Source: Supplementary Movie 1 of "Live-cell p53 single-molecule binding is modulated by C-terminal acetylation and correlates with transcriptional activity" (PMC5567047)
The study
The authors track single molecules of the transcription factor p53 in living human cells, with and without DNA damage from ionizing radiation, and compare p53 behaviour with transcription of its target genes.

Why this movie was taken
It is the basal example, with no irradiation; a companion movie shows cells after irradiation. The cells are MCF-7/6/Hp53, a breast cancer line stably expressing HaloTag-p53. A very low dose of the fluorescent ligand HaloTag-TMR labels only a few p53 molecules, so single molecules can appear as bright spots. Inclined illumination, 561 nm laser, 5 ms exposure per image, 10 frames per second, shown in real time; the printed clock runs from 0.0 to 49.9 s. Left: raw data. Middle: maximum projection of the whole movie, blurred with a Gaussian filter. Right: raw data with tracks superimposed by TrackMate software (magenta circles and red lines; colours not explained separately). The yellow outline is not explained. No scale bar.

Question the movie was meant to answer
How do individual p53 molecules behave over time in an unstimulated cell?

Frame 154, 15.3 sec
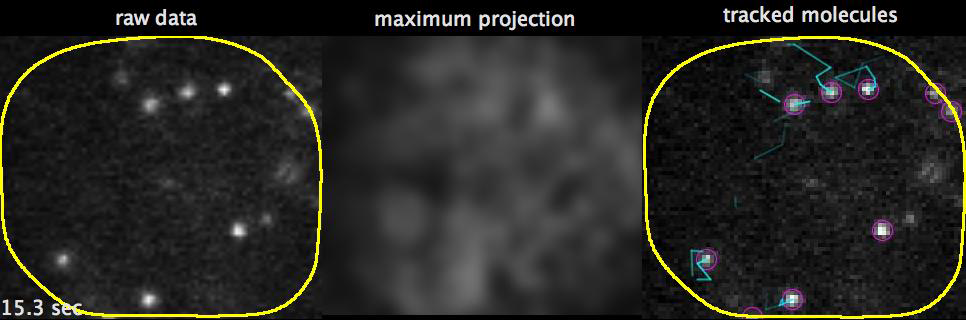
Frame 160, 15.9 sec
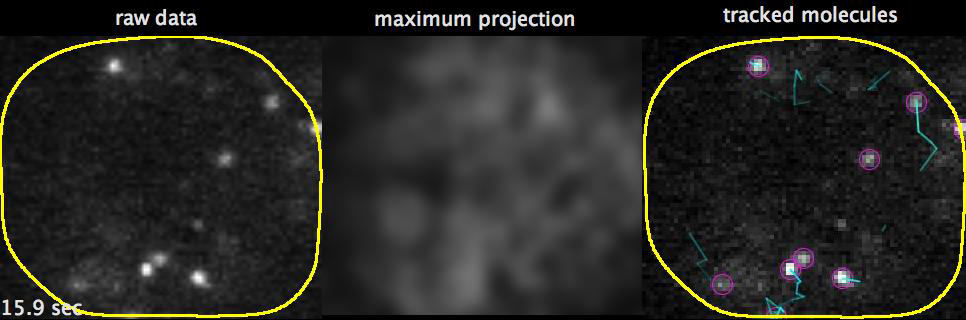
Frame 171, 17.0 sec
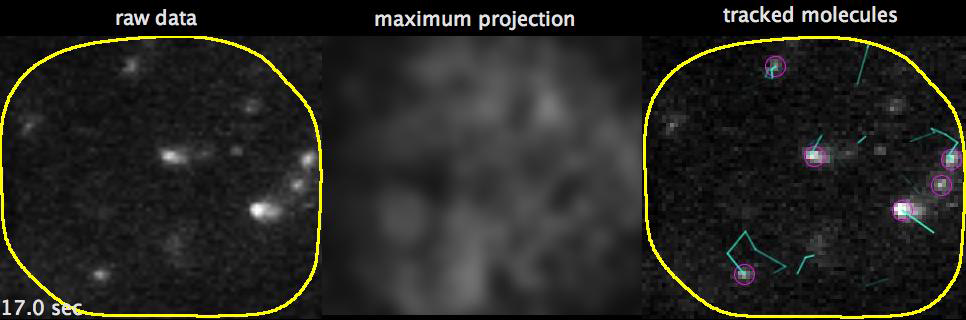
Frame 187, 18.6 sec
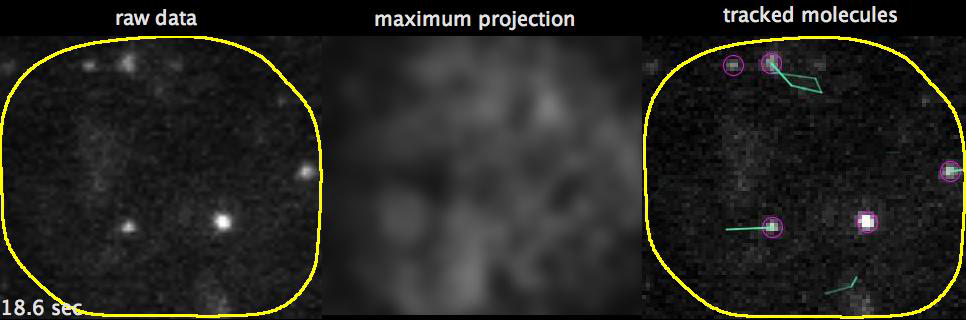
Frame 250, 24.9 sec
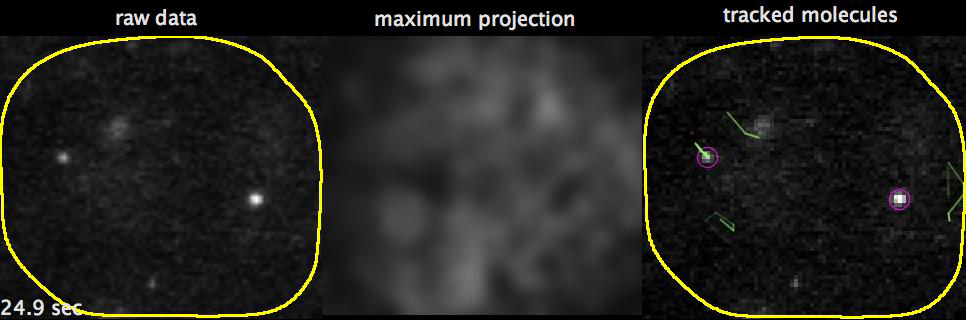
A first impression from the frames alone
One small place near the top is reoccupied by p53 many times across the movie. Seen in frames: by eye, on the sampled sheets, compact p53 spots fall at nearly the same place at 9.9, 17.0-17.1, 18.6, 34.4, 42.7 and 49.9 s, with near misses at 35.6 and 44.1 s. The notes treat the early visits (local stay 9.4-10.2 s, tangle 15.9-16.8 s) as separate events and do not link them to the late ones. Established: freely diffusing molecules have no reason to prefer one point, whereas accessible or binding-rich chromatin can recapture different copies. Inference: this could be a recurrent p53 interaction site or a chromatin pocket that retains p53 weakly for tens of seconds. Chance, picking the site after seeing the data, and confinement under the nuclear border remain possible.

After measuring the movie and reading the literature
Repeated p53 visits near the top look ordinary
In the one cell filmed, p53 spots do keep appearing near one place at the top of the nucleus (11 separate visits in 50 seconds), but most are moving molecules in an area that is p53-rich anyway, and the counts do not show that this place is special.

What cannot be tested comes first: this is one cell without a DNA marker or labelled target gene, so the cause of any uneven p53 density stays open, and the same place cannot be examined in another cell.

In an undamaged cell most p53 copies roam; a minority sit on chromatin for seconds. The first reader saw spots returning to one place under the upper border and suggested a recurrent binding site or a weakly retaining pocket.

The returns are real. At 7 of 7 named times a spot lies within about 0.3 µm of one point. Across 500 frames there are 13 tracks in 11 separate visits within 290 nm, starting at frame 43 rather than 100.

That the place is special is not shown. It lies in a band where p53 is seen up to 2.6 times as densely as in the nucleus overall. Moving tracks by 0.4-0.7 µm, which roughly keeps the band but erases a point-like site, still gives 8-10 visits at the centre against 11. With the stricter detector eight separated places, this one included, are as busy.

Some measurements lean the other way. Moving tracks by about 1.1 µm never matched the best window at the site in 60 runs, although that also blurs the band, and 78% of those shuffled maps had an equally busy place somewhere. With one detector setting the site ranks first in the nucleus. Visit maps are more uneven than shuffled ones, so some clustering exists in this nucleus. The map-wide test catches 18 added visits 20/20 but 10 added visits 0/20. A weak effect remains possible.

The visitors mostly do not behave as if captured. Of 24 linked steps, 19 are 180-430 nm per frame; three plainly held molecules elsewhere have median steps of 80-110 nm. One of 28 detections is followed by a spot within 145 nm. Visitors are less often single-frame than average (8 of 18 against 73%), which could mean slowing, but long tracks are more likely to cross any circle.

None of four other movies has a place exceeding its own map-wide null; each is one cell with fewer tracks.

In what I read and viewed of the source paper (Figs 1, 2, Supp. Figs 2-4), residence and bound fraction are measured, not revisits; Supp. Fig. 2b shows patchy coverage. The nearest opened work, PMC10575952, describes compact p53 sampling of dense chromatin. It could explain the band, as could the inclined light sheet.

Verdict: real returns, best explained by uneven density and choosing the place after looking.

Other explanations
1. Specific recurrent p53 binding site (about 3%). For: 11 visits. Against: 1 of 28 detections stays put in the next frame; y scatter of named spots (167 nm) exceeds the scatter of three real long stays (44-127 nm), though chromatin movement over 40 s could add to it. Deciding test not possible here: labelled target locus and wild type against binding mutant at the same locus.
2. Weakly retaining chromatin pocket (about 12%). For: fewer single-frame tracks than overall (8 of 18, 44%, vs 73%), more tracks of 3 or more frames (6 of 18, 33%, vs 11%), one molecule lingering at frames 96-103; the 30-px shuffle excess. Against: long tracks are more likely to cross any disc and crowding joins tracks; the lingering molecule steps 1.6-9 px; no excess in the 12-px shuffle. A matched test of track length in equally dense places was not run.
3. Border confinement or focal slice (part of the main explanation). For: the raised band follows the upper-left border. Against border alone: at the same depth, density is about 7 per 1000 px2 at the far left and 17-28 on most of the right (43.5 at x 174-190).
4. One blinking molecule (about 2%). Moving visitors and gaps up to about 11 s speak against it.
5. Drift, hot pixel, repeated frames (about 1%). No identical consecutive frames (smallest difference 5.3 grey levels). Drift could not be measured: backgrounds of the three thirds correlate 0.27, 0.03 and 0.00.

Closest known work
Nearest: PMC10575952 (opened by keyword passages), p53 in living cells with DNA-density imaging: p53 alternates fast diffusion with slow compact sampling of dense chromatin over about 100-300 nm, without visible clusters. Same: uneven, locally trapped p53 sampling. Differs: pooled statistics with a DNA map, not many copies at one chosen point. Left as new: nothing established; only the untested possibility of a pocket revisited by successive copies.
PMC4381973 (opened by passages), Sox2: long-lived binding sites form local hotspots by pair correlation. Same: hotspots from accumulated single molecules. Differs: stable binders (>3 s), 3D, another factor.
PMC4095940 (opened by passages): compact explorers revisit neighbouring places. Same: recurrence as a concept. Differs: P-TEFb and c-Myc.
PMC5567047 (source, opened): residence times and bound fraction, no revisit map found.

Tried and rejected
Border-matched ranking alone favours the site but ignores uneven density and after-the-fact choice. Loose-detector maps across movies gave false hotspots from marks, outlines and a wrong mask, and the planted control failed up to 16 visits; redone in a check. A first stability script was discarded (outline contamination, missing values). Fine-scale long-lag clustering with the looser detector (ratio 1.05-1.18) was not repeated by the stricter one (1.01); reported but not relied on. Time shuffling showed excess close pairs within 3 s (1.15-1.5 times), expected from broken tracks and slow molecules; it cannot test a permanent site. Long-lag pair excesses in Movie 2 (1.13, z 4.5), Movie 3 (1.10, z 2.0), and binding-mutant Movie 6 (1.18, z 2.4), with Movie 4 at 1.09 (z 1.1), are single cells and may come from split long stays or nucleolar edges; not pursued. The busiest place here, (152,276-280), has map-wide p 0.02 with the stricter detector, but the top place in the other detector has p 0.17-0.22 (8 px radius); not pursued.

